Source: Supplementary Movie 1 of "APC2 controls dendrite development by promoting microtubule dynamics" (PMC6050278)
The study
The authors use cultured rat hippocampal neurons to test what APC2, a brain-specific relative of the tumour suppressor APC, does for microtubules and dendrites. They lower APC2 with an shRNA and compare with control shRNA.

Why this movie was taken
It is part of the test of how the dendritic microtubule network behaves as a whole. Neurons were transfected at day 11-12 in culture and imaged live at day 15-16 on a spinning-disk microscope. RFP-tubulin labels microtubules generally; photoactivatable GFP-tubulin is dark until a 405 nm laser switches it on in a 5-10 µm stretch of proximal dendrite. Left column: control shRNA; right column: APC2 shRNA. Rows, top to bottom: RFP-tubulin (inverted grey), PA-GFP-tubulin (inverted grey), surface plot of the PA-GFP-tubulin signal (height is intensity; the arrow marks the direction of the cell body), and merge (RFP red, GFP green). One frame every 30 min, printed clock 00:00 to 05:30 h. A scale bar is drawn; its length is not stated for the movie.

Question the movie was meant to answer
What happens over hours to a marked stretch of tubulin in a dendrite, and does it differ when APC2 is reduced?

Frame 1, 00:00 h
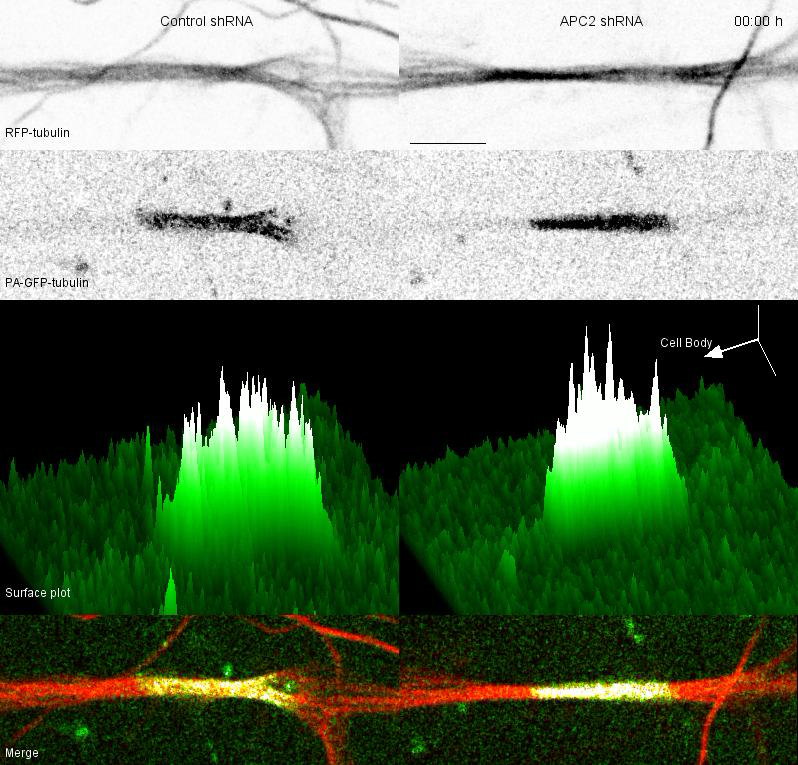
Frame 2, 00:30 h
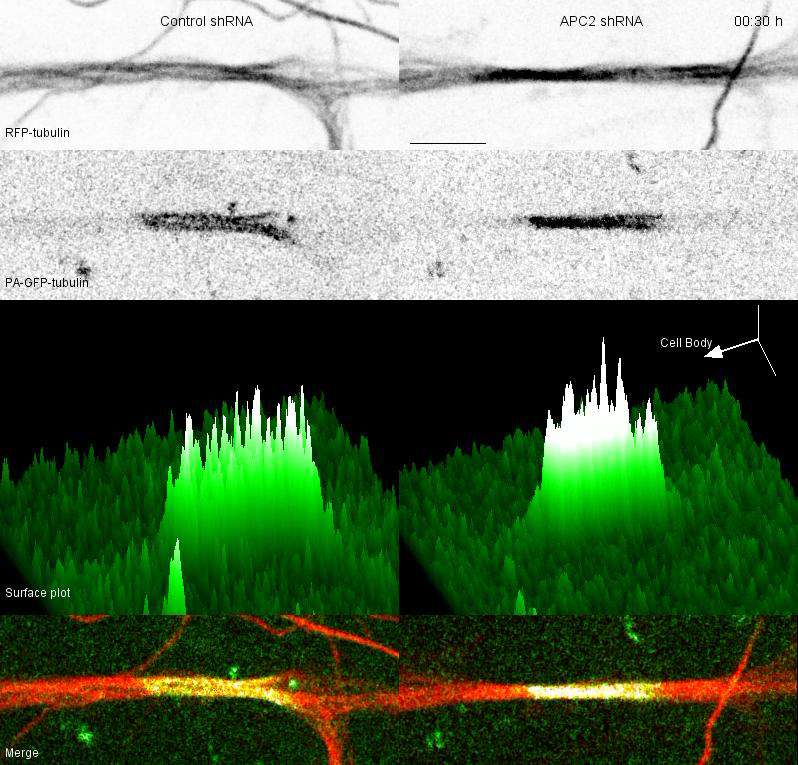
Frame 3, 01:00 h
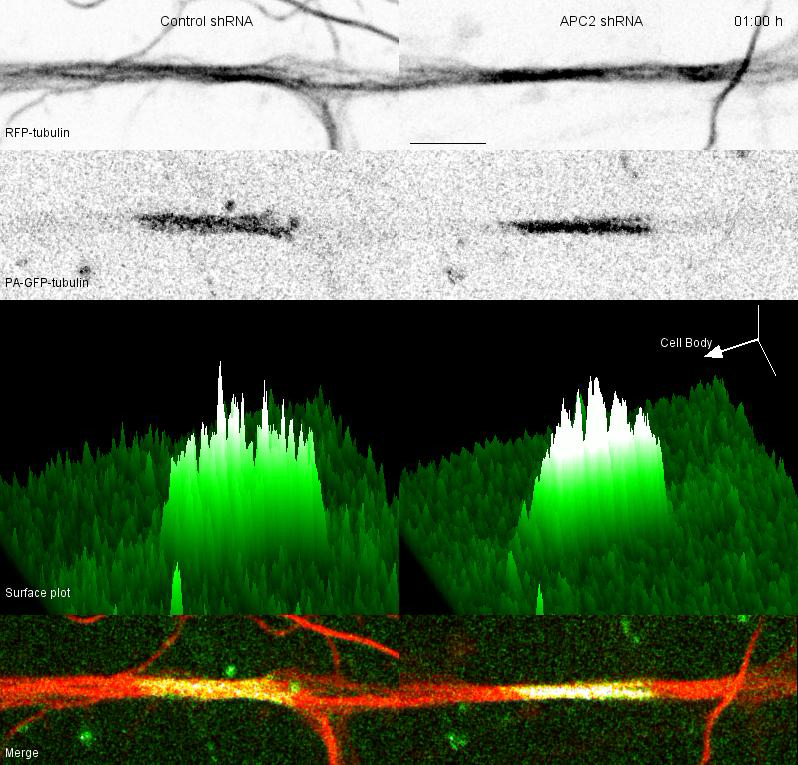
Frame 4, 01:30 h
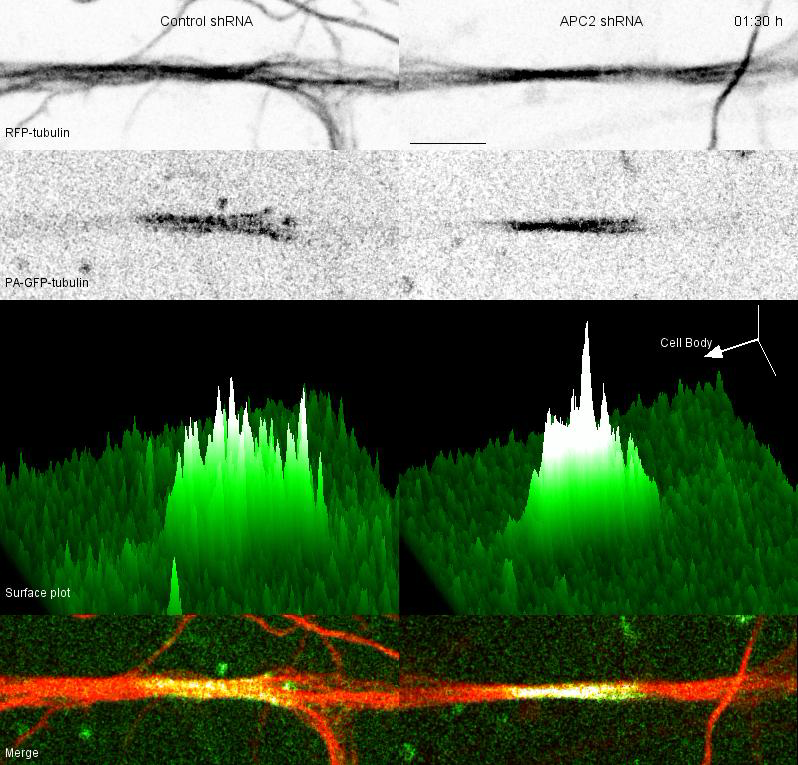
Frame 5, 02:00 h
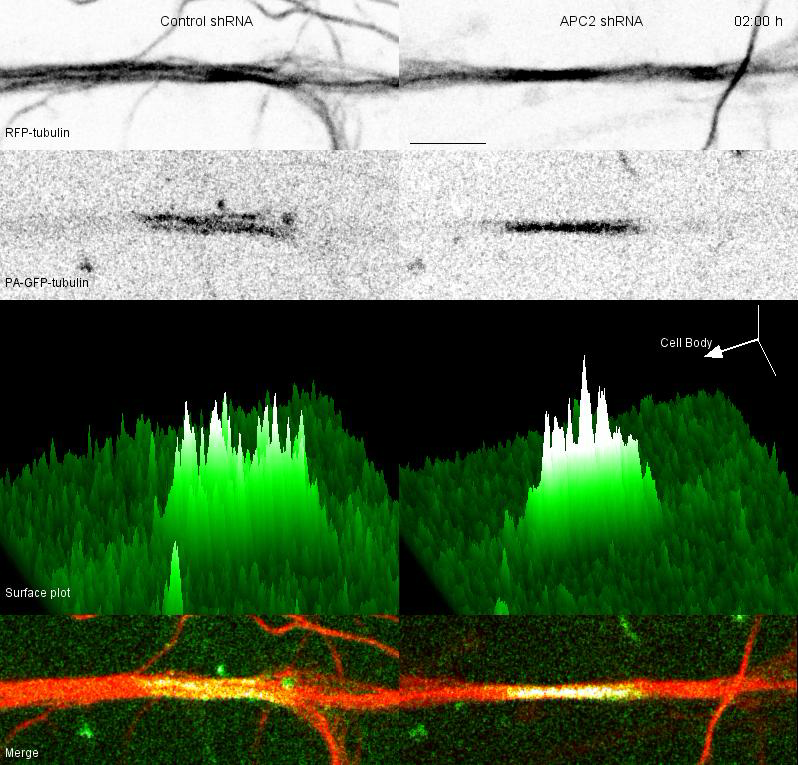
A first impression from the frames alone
A narrow marked bundle slides through a dense microtubule zone that does not travel with it. Seen: the marked band narrows, mostly by 02:00 h, into a line within a shaft that does not narrow, and it travels while the dense RFP-tubulin stretch stays roughly in place. At the start the cohort extends farther from the cell body than this stretch; by the end it covers the stretch and reaches past its cell-body end. Inference: the marked tubulin may have been in two pools, an edge or labile pool that is lost early and a long-lived bundle that slides within a stationary array. Alternatively, the dense stretch is a steady-state accumulation through which polymer flows. These differ in whether unmarked microtubules also move.

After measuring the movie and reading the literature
Marked tubulin thins while moving toward cell body
In one APC2-depleted dendrite, marked microtubules drift about 4 µm towards the cell body while those along one side fade early, and because the fading side moves with the rest before it disappears, this looks like a moving array with faster turnover at one edge and not a thin bundle sliding through a fixed array.

What cannot be settled comes first: nothing here shows whether unmarked microtubules move, because red tubulin is everywhere and partly saturated. All statements rest on one APC2-depleted and one control dendrite.

The first reader's observation holds. In the APC2-depleted dendrite the marked band shrinks from 0.95 of the shaft width to 0.70 by 02:00 and 0.45 by 04:00, with a partial rebound at 04:30-05:00. The shaft does not shrink. Display saturation exaggerates the early width but explains only part. The band moves 57-72 px somaward, about 4 µm if the bar is 5 µm (inferred), holding its length until the last frame. The bright red stretch stays put. The control cohort barely moves.

The separate green row drifts against the red one and makes the late band seem to leave the dendrite. The merge panel corrects this. The loss is one-sided: the top fifth of the shaft loses 96% of its marked signal, the bottom fifth 21%, while red tubulin persists above. Replacement by unmarked polymer is the likely cause; stability was not imaged, and twisting of the array cannot be excluded.

Does a stable bundle slide through a stationary array? I repeated the edge test in coordinates tied to the shaft, since the shaft tapers. Over the first four frames the flank that will fade moves at -9.5 px per frame and the surviving flank at -9.7, with overlapping intervals; the middle is somewhat faster at -11.1. My earlier fixed-row version had the upper flank slower. Both pools therefore travel before one disappears, which favours an array moving across its width. The red stretch is a poor witness to a stationary array: in frame 1 it is mostly a constriction, although clipped later frames are less clear.

The source already says that signal is lost mainly in outer dendrite and that regions translocate somaward as a unit, farther when APC2 is reduced, citing this movie (Fig. 4b-c). Supplementary legends add nothing on this assay. Stable cores and dynamic shells, separate bundles and somaward array movement are known. What is left is a small measurement of comovement in one cell.

Verdict: observation real; two-pool idea supported and essentially published; stationary-array idea not supported. The other movie is a different assay.

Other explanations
(a) Long-lived bundle sliding past a stationary array: needs neighbouring polymer to stay still. The marked flank does not stay still in f1-f4; after that it is too dim, and unmarked polymer is untested. About 12%.
(b) Steady-state dense accumulation with polymer flowing through: the flow part fits the best explanation. A true accumulation has weak support from late, clipped frames. About 12% beyond geometry.
(c) Saturation alone: accounts for about 2-3 px. About 3%.
(d) Drift or misregistration alone: debris moves at most 16 px against 57-72 px for the edges, control stays put. Rejected for travel; it does distort row comparisons.
(e) Lost flank rotated or left focus: RFP still fills that strip, against simple defocus; without z-stacks, twisting of the array cannot be excluded. About 10%.
(f) Cohort merely entered a tapered shaft: rejected, the loss remains in shaft-relative coordinates.

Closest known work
Nearest: PMC6050278 (opened, source): same translocation and outer-dendrite signal loss. Left as new: only a measurement that the fading flank moves at the same speed before it fades, in one dendrite, and the mismatch with the fixed red stretch.
PMC8416025 (opened, passages): acetylated core and tyrosinated shell in rat hippocampal dendrites; predicts edge loss, no movement.
PMC5746200 (opened, passages): stable and dynamic microtubules form separate bundles; allows an off-centre survivor.
PMC7063570 (opened, passages): PA-GFP-tubulin in DIV12 dendrites; retrograde displacement in wild type, elongation and movement to the soma in about 80% after KIFC3 or CAMSAP2 knockdown.
PMC9635824 and PMC9635826 (opened, passages): somaward flow of the array in developing neurites, retained in dendrites; much faster (0.53 µm/min in early neurites in the first).
PMC12718633 (opened, passages): stable microtubules flow somaward in stage 2 neurons at speeds similar to the whole population.

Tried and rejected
Green line leaving the shaft: display misregistration; inside the shaft in the merge. Narrowing as pure clipping: rejected by re-clipping. Narrowing or flank loss as shaft taper: rejected in shaft-relative coordinates. Slower upper flank from fixed rows: not upheld in shaft-relative coordinates over f1-f4. RFP texture as a motion marker: static while GFP motion is found, but partly saturated and shaped by shaft width, so uninformative about unmarked polymer. Whole-series upper-strip correlation: unreliable once dim. Constriction reading of the dense stretch: fits f1, weaker in clipped late frames and not for the 690 px region. Drift from the crossing neurite: poorly constrained along its length.

